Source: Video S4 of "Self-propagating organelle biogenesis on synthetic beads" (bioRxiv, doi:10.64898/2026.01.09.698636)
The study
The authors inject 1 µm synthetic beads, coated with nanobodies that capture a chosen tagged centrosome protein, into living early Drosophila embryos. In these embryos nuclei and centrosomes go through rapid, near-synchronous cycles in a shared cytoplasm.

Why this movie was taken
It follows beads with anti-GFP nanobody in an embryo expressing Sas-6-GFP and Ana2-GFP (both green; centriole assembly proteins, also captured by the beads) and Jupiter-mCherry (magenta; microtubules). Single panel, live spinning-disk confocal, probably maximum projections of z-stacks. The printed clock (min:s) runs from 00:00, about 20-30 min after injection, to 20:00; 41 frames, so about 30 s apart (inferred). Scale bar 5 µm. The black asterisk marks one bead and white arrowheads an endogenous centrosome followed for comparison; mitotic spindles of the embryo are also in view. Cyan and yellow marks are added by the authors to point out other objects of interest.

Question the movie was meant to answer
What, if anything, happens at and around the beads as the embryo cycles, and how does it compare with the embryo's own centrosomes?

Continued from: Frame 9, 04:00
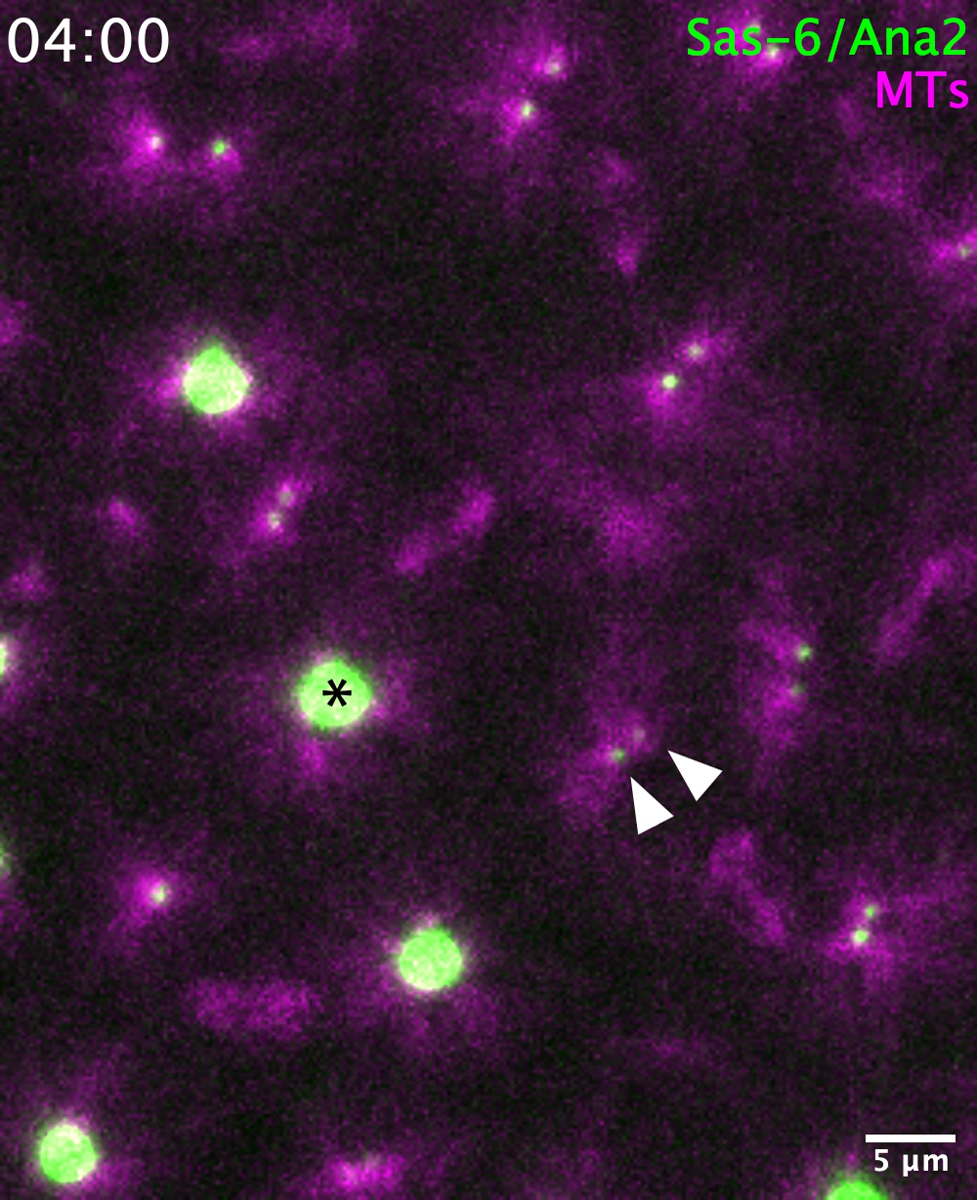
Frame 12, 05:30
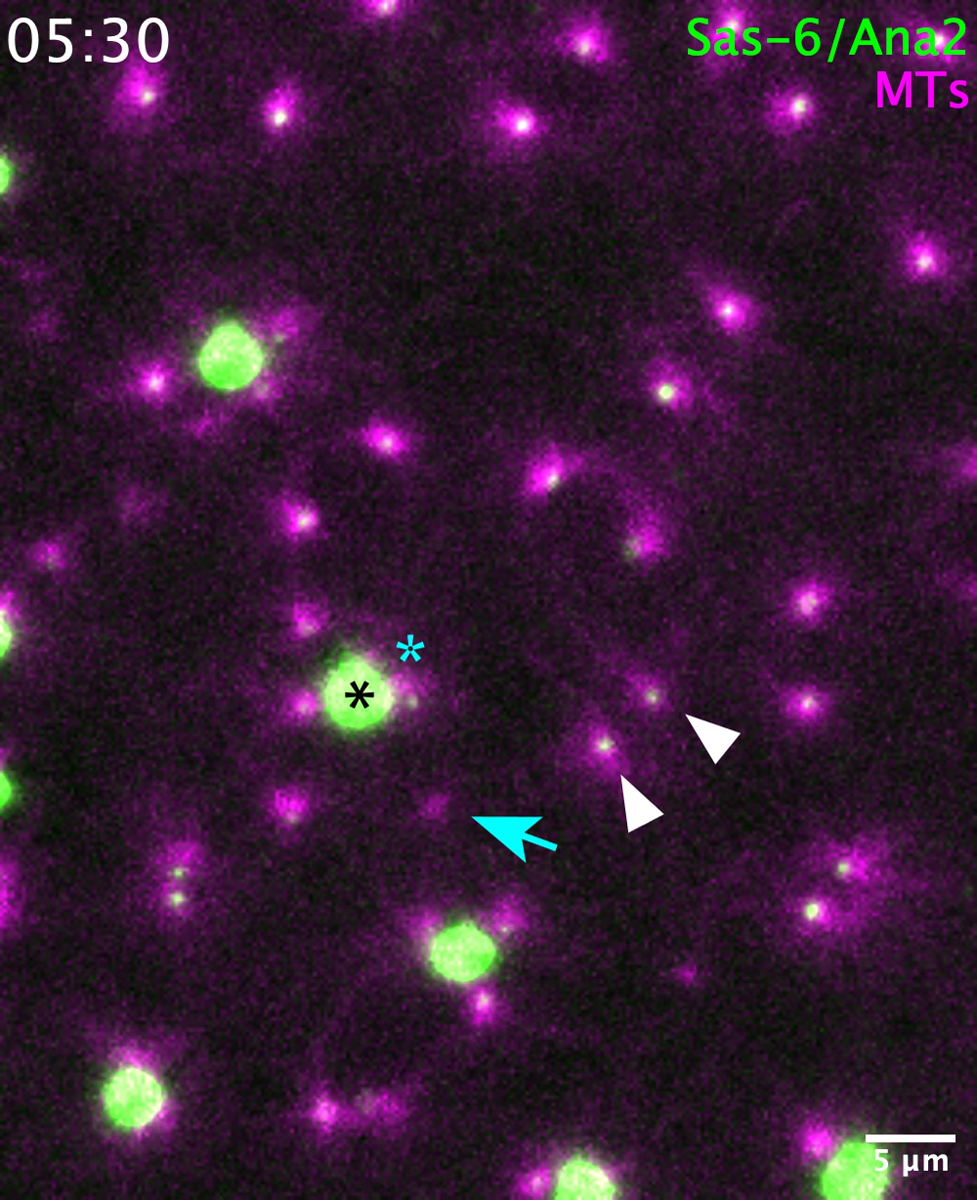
The beads are now giving off small microtubule organisers while the embryo's own centrosomes separate. The stub below the asterisked bead at 04:00 has become a detached Jupiter focus by 04:30 and lies 7-8 µm from the bead centre by 05:30, so that stub was probably an emerging focus. Three more leave or line the same bead by 05:30: one above left about 4.5 µm out, one to the left, and the one by the cyan asterisk, each with a Sas-6/Ana2 dot. Compact foci also surround the upper-left and lower beads.

The beads may therefore have assembled centriole-like structures that gather pericentriolar material and are released around mitotic exit. The first-released focus has strong Jupiter but a dot less than half as bright as an endogenous centriole's, so it was let go with little Sas-6/Ana2. Shed clumps of coat protein and material remain possible, as the dots alone do not prove centrioles. The cyan-arrowed focus has weaker Jupiter, lacks a dot above background and has an uncertain origin.

In parallel, the arrowed endogenous pair widens to about 4 µm, the lower-left centrosome finally splits, and the central spindles have gone, consistent with interphase entry.

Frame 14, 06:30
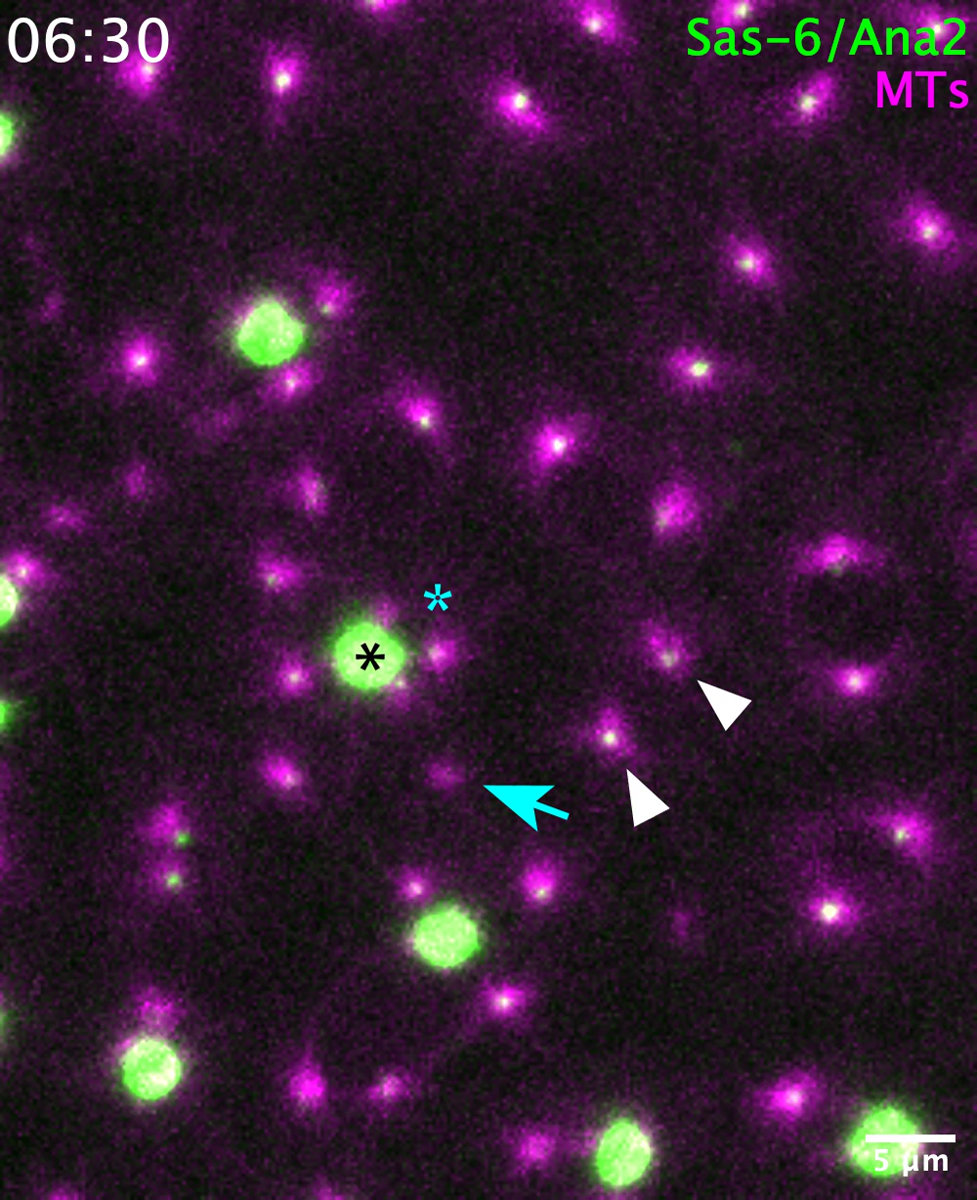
The embryo's bead-derived organisers are now moving off the beads as independent units, while its own centrosomes separate around re-forming nuclei. At least six foci have now appeared at the asterisked bead. The three earliest lie about 4, 7 and 8 µm from its centre, the cyan-asterisked one goes from about 3 to nearly 4 µm, and two sit at the bead's edge, so release is staggered. A focus beside the lower bead also goes from about 3 to 6 µm. Keeping microtubules after leaving the coat favours centriole-like structures with their own pericentriolar material over passive debris.

The two foci that have travelled furthest from this bead brighten in Sas-6/Ana2 as they move away, which passive clumps should not do. They may be assembling further in early interphase, when endogenous daughter centrioles incorporate Sas-6 in fly embryos (PMC5881511). The beads keep most of their coat.

The arrowed endogenous pair widens from about 4 to 5.5 µm, and several pairs flank round, microtubule-poor areas that are probably interphase nuclei. Similar motor or microtubule-based forces may spread both kinds of organiser. The cyan-arrowed focus remains weak, without a clear dot.

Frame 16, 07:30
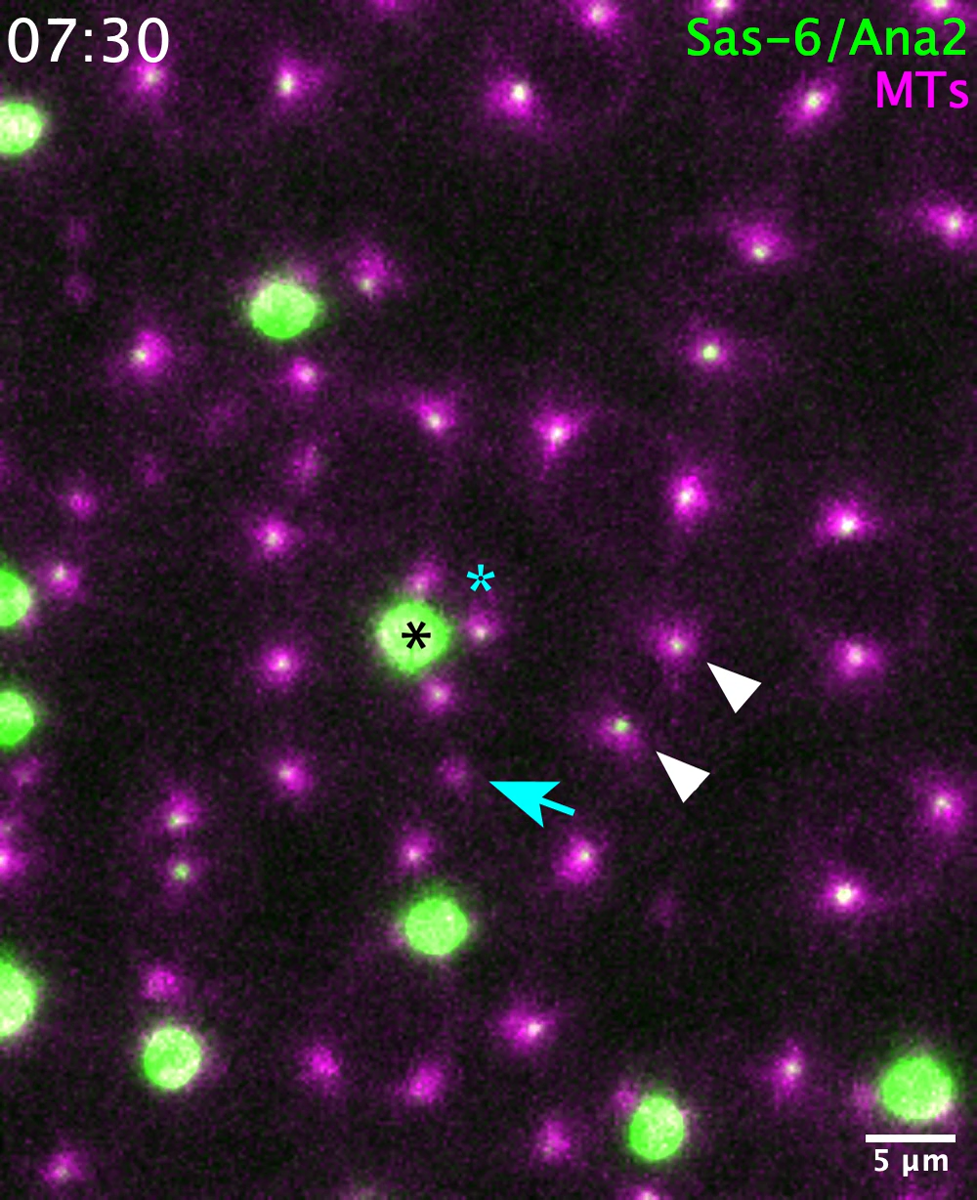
Release from the beads continues in a staggered way, while separation of the embryo's own centrosomes is levelling off in places. At the asterisked bead, the focus below it moves from about 2.5 to 3.6 µm from the bead's centre and now shows a clear gap and its own Sas-6/Ana2 dot, the focus above it moves out less, and the one to its left goes from about 4.3 to 7.5 µm. Foci beside the upper-left, lower and lower-left beads each gain about 1 µm. The cyan-asterisked focus stays near 4 µm, keeping its dot and microtubules as the bead drifts, so it may still be loosely tethered or simply co-drifting.

Several foci at a single bead suggest multiple assembly sites on the coat, unlike the paired centrioles of a centrosome. Combined dots and microtubules fit centriole-like units, though they do not prove centriole structure.

The arrowed pair holds at about 5.5 µm, while another pair flanking a probable nucleus widens from 6.3 to 7.5 µm, so progress varies between nuclei. The cyan-arrowed focus persists and a very faint Sas-6/Ana2 dot begins to show in it. Here a microtubule focus came before detectable Sas-6/Ana2.

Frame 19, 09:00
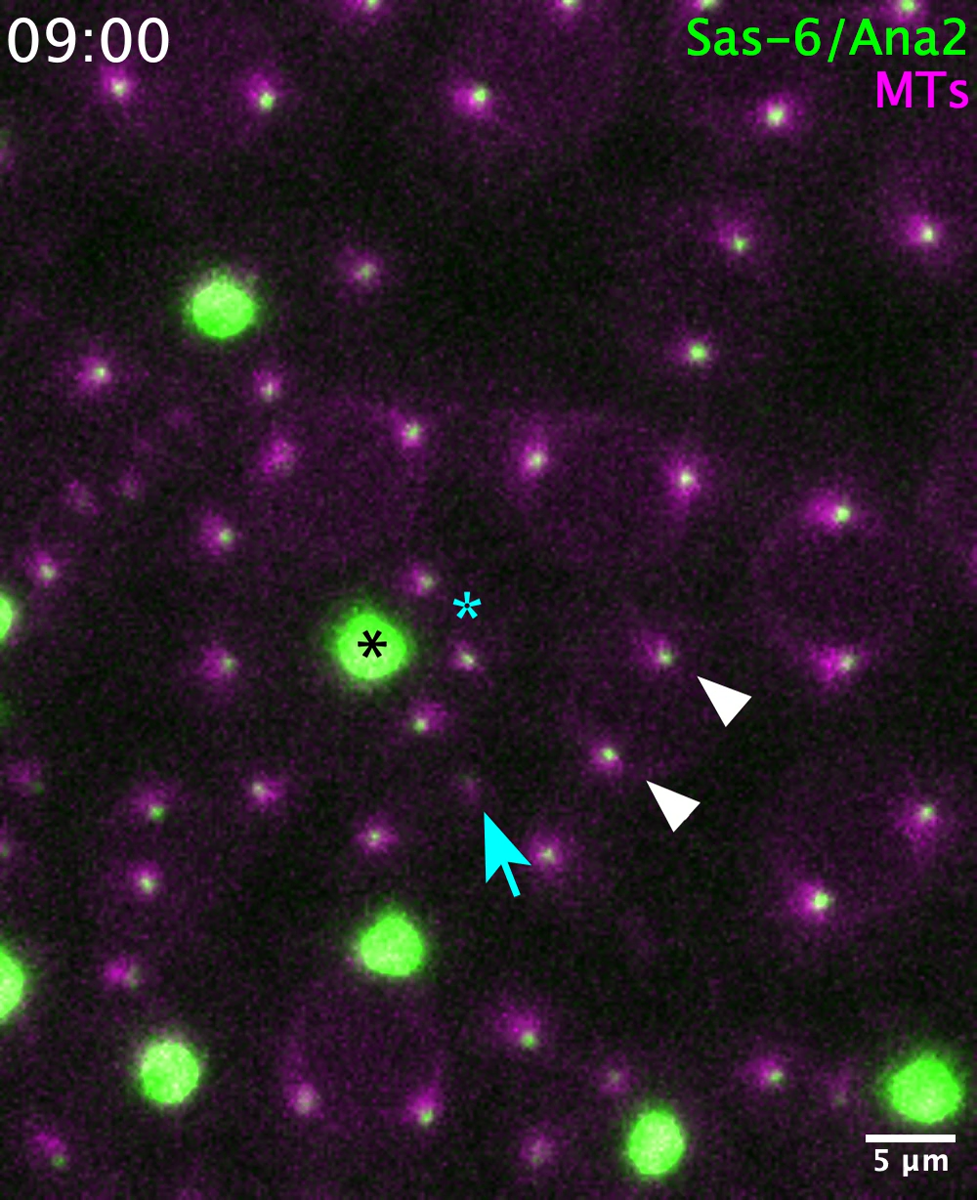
The bead-derived organisers are now clearly separate from their beads. The three foci nearest the asterisked bead go from about 2.7-3.8 µm to 4.9-5.5 µm from its centre, each keeping a Sas-6/Ana2 dot, and the three released earlier are 8-10 µm away. Much of this widening comes from the bead drifting away while the foci largely stay behind. That argues against the tether I suggested at 07:30. Foci beside the lower and lower-right beads also separate further, to about 6 and 4 µm. At the upper-left bead a new dotted focus appears at the edge by 08:30, so the coat can still produce foci late in interphase.

Jupiter dims around endogenous and bead-derived foci alike, leaving the dots more prominent. This probably reflects reduced microtubule nucleation in interphase, though bleaching could contribute. The cyan-arrowed focus loses about half of its Jupiter from an already low level, yet it has gained a faint Sas-6/Ana2 dot, clear by 08:00. It probably has a core short of assembly proteins rather than none.

The arrowed pair widens again, from 5.5 to about 6.3 µm, so its earlier levelling was a pause. Several pairs now flank round, faintly outlined areas, probably enlarging interphase nuclei.

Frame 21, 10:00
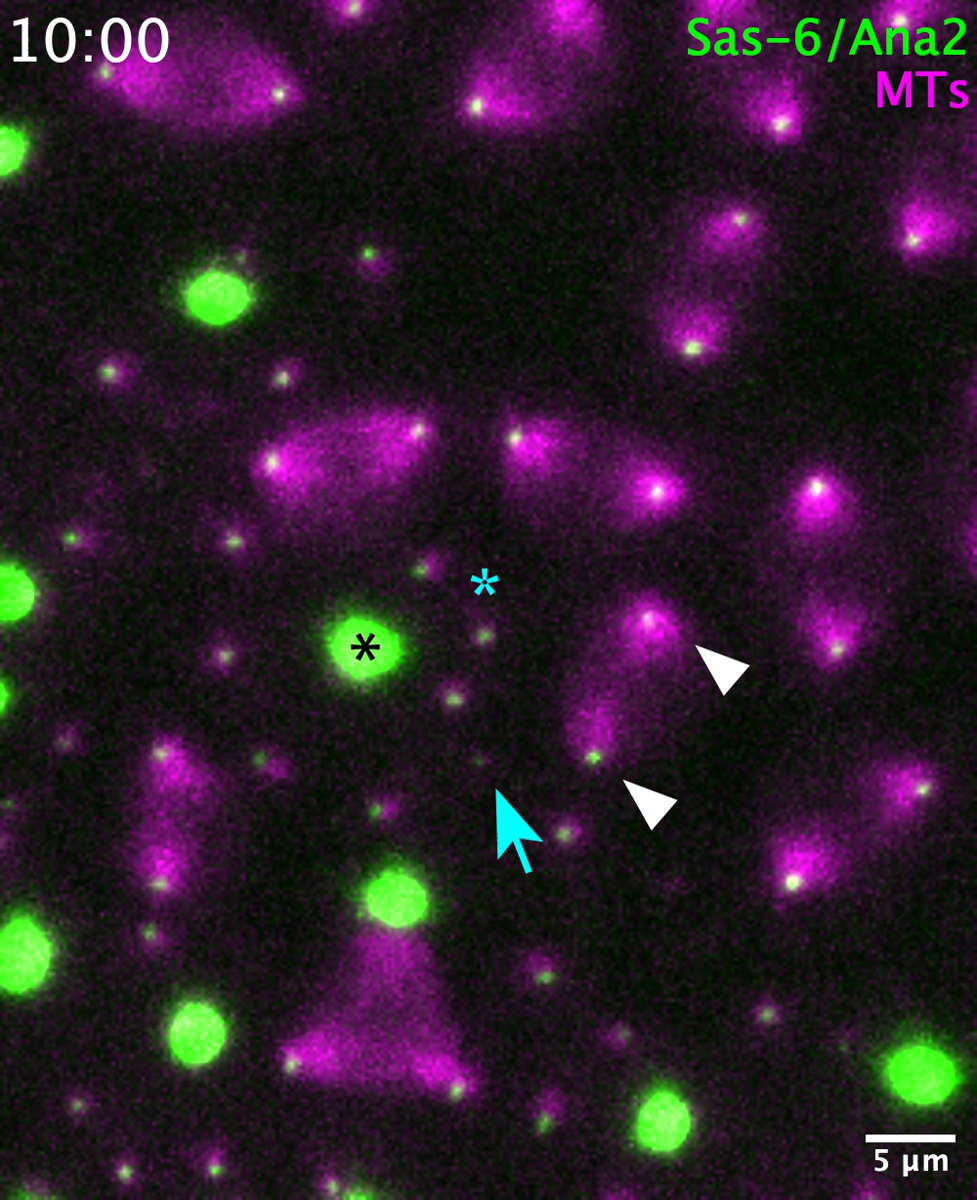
The embryo has re-entered mitosis. By 09:30 Jupiter rises sharply at many centrosomes while nuclei are still round, and by 10:00 spindles about 7-10 µm long occupy the nuclear regions, consistent with nuclear envelope breakdown. Rising Cdk1 and Polo activity probably drives this. The recovery also makes bleaching a poor explanation for the 09:00 dimming.

Bead-derived organisers diverge from centrosomes here. The three around the asterisked bead, now about 5.6-6.6 µm away, keep their Sas-6/Ana2 dots but lose Jupiter. They may lack mature pericentriolar material, or sit too far from chromatin and lose microtubule components to the spindles. The cyan-arrowed focus keeps a faint but definite dot while its Jupiter almost disappears. The new focus at the upper-left bead's edge keeps its dot and stays close to the coat.

The lower bead gains a nucleus-facing Jupiter cap by 09:30, then becomes the broad third corner of a triangular spindle. The cap's early timing favours bead-associated nucleation over later snagging, though nearby beads without nuclear contact remain bare.

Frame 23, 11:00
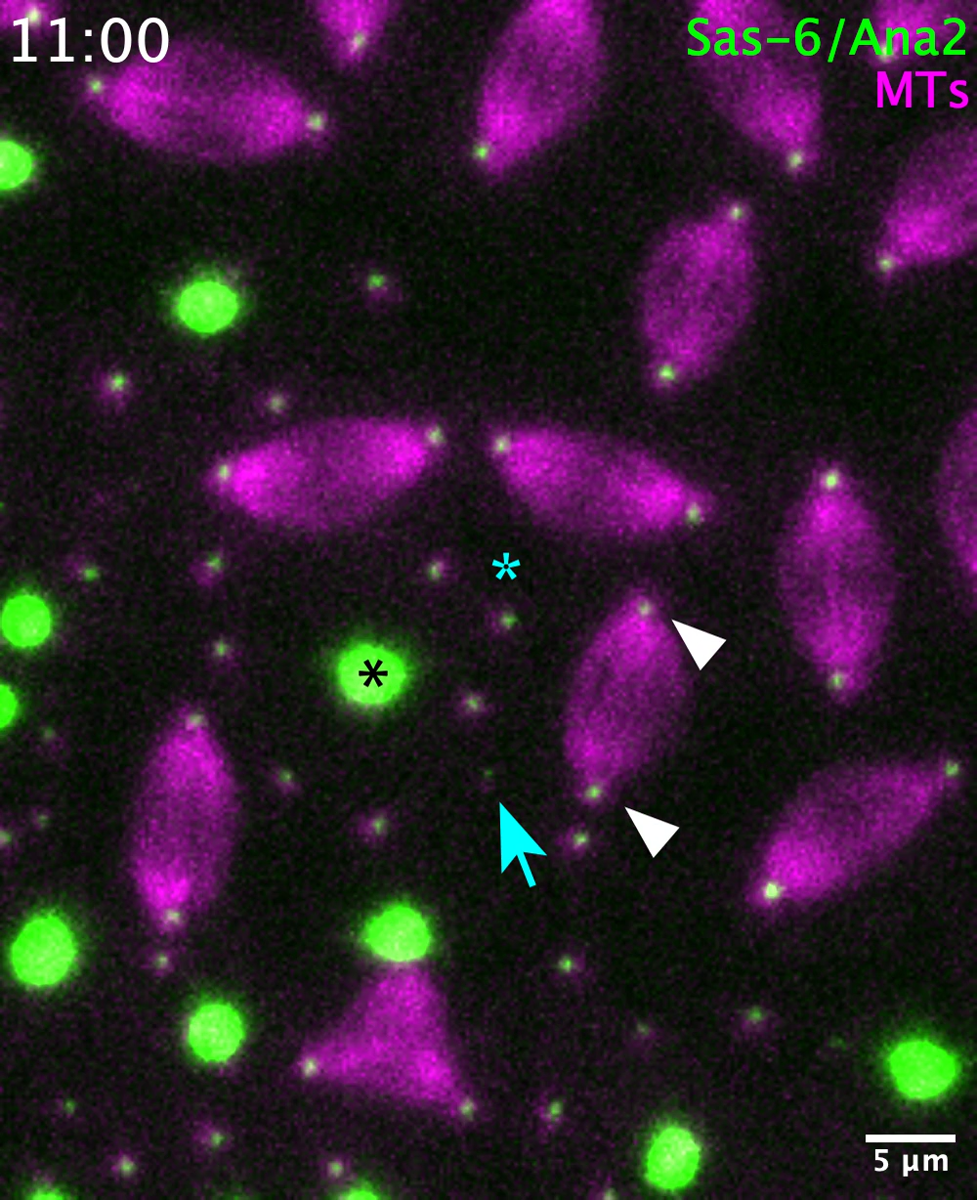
The embryo's spindles progress through prometaphase toward metaphase. Jupiter, concentrated at the poles at 10:00, fills the area between them by 10:30. The spindles then lengthen, the arrowed one from about 8 to 10.6 µm and the left one from 7 to 11 µm. Microtubule growth from centrosomes and around chromatin, with motor sorting, probably builds these fusiform bodies.

The triangular spindle does not lengthen. Its two centrosomes stay about 9 µm apart, while the bead at its third corner comes about 1.5 µm closer to the line joining them. That persistent contact suggests attachment and perhaps inward pulling, with the bead serving as an extra pole. Chromosome alignment there cannot be judged.

The free foci, mostly bead-derived, keep Sas-6/Ana2 dots with little Jupiter and build no spindles. Even those now within about 2.5-3 µm of spindle poles stay weak and outside, making distance from chromatin a less complete explanation. They probably recruit little mitotic pericentriolar material, although competition remains possible. The cyan-arrowed focus has almost no Jupiter left but keeps its faint dot, so losing microtubules does not mean losing the core.

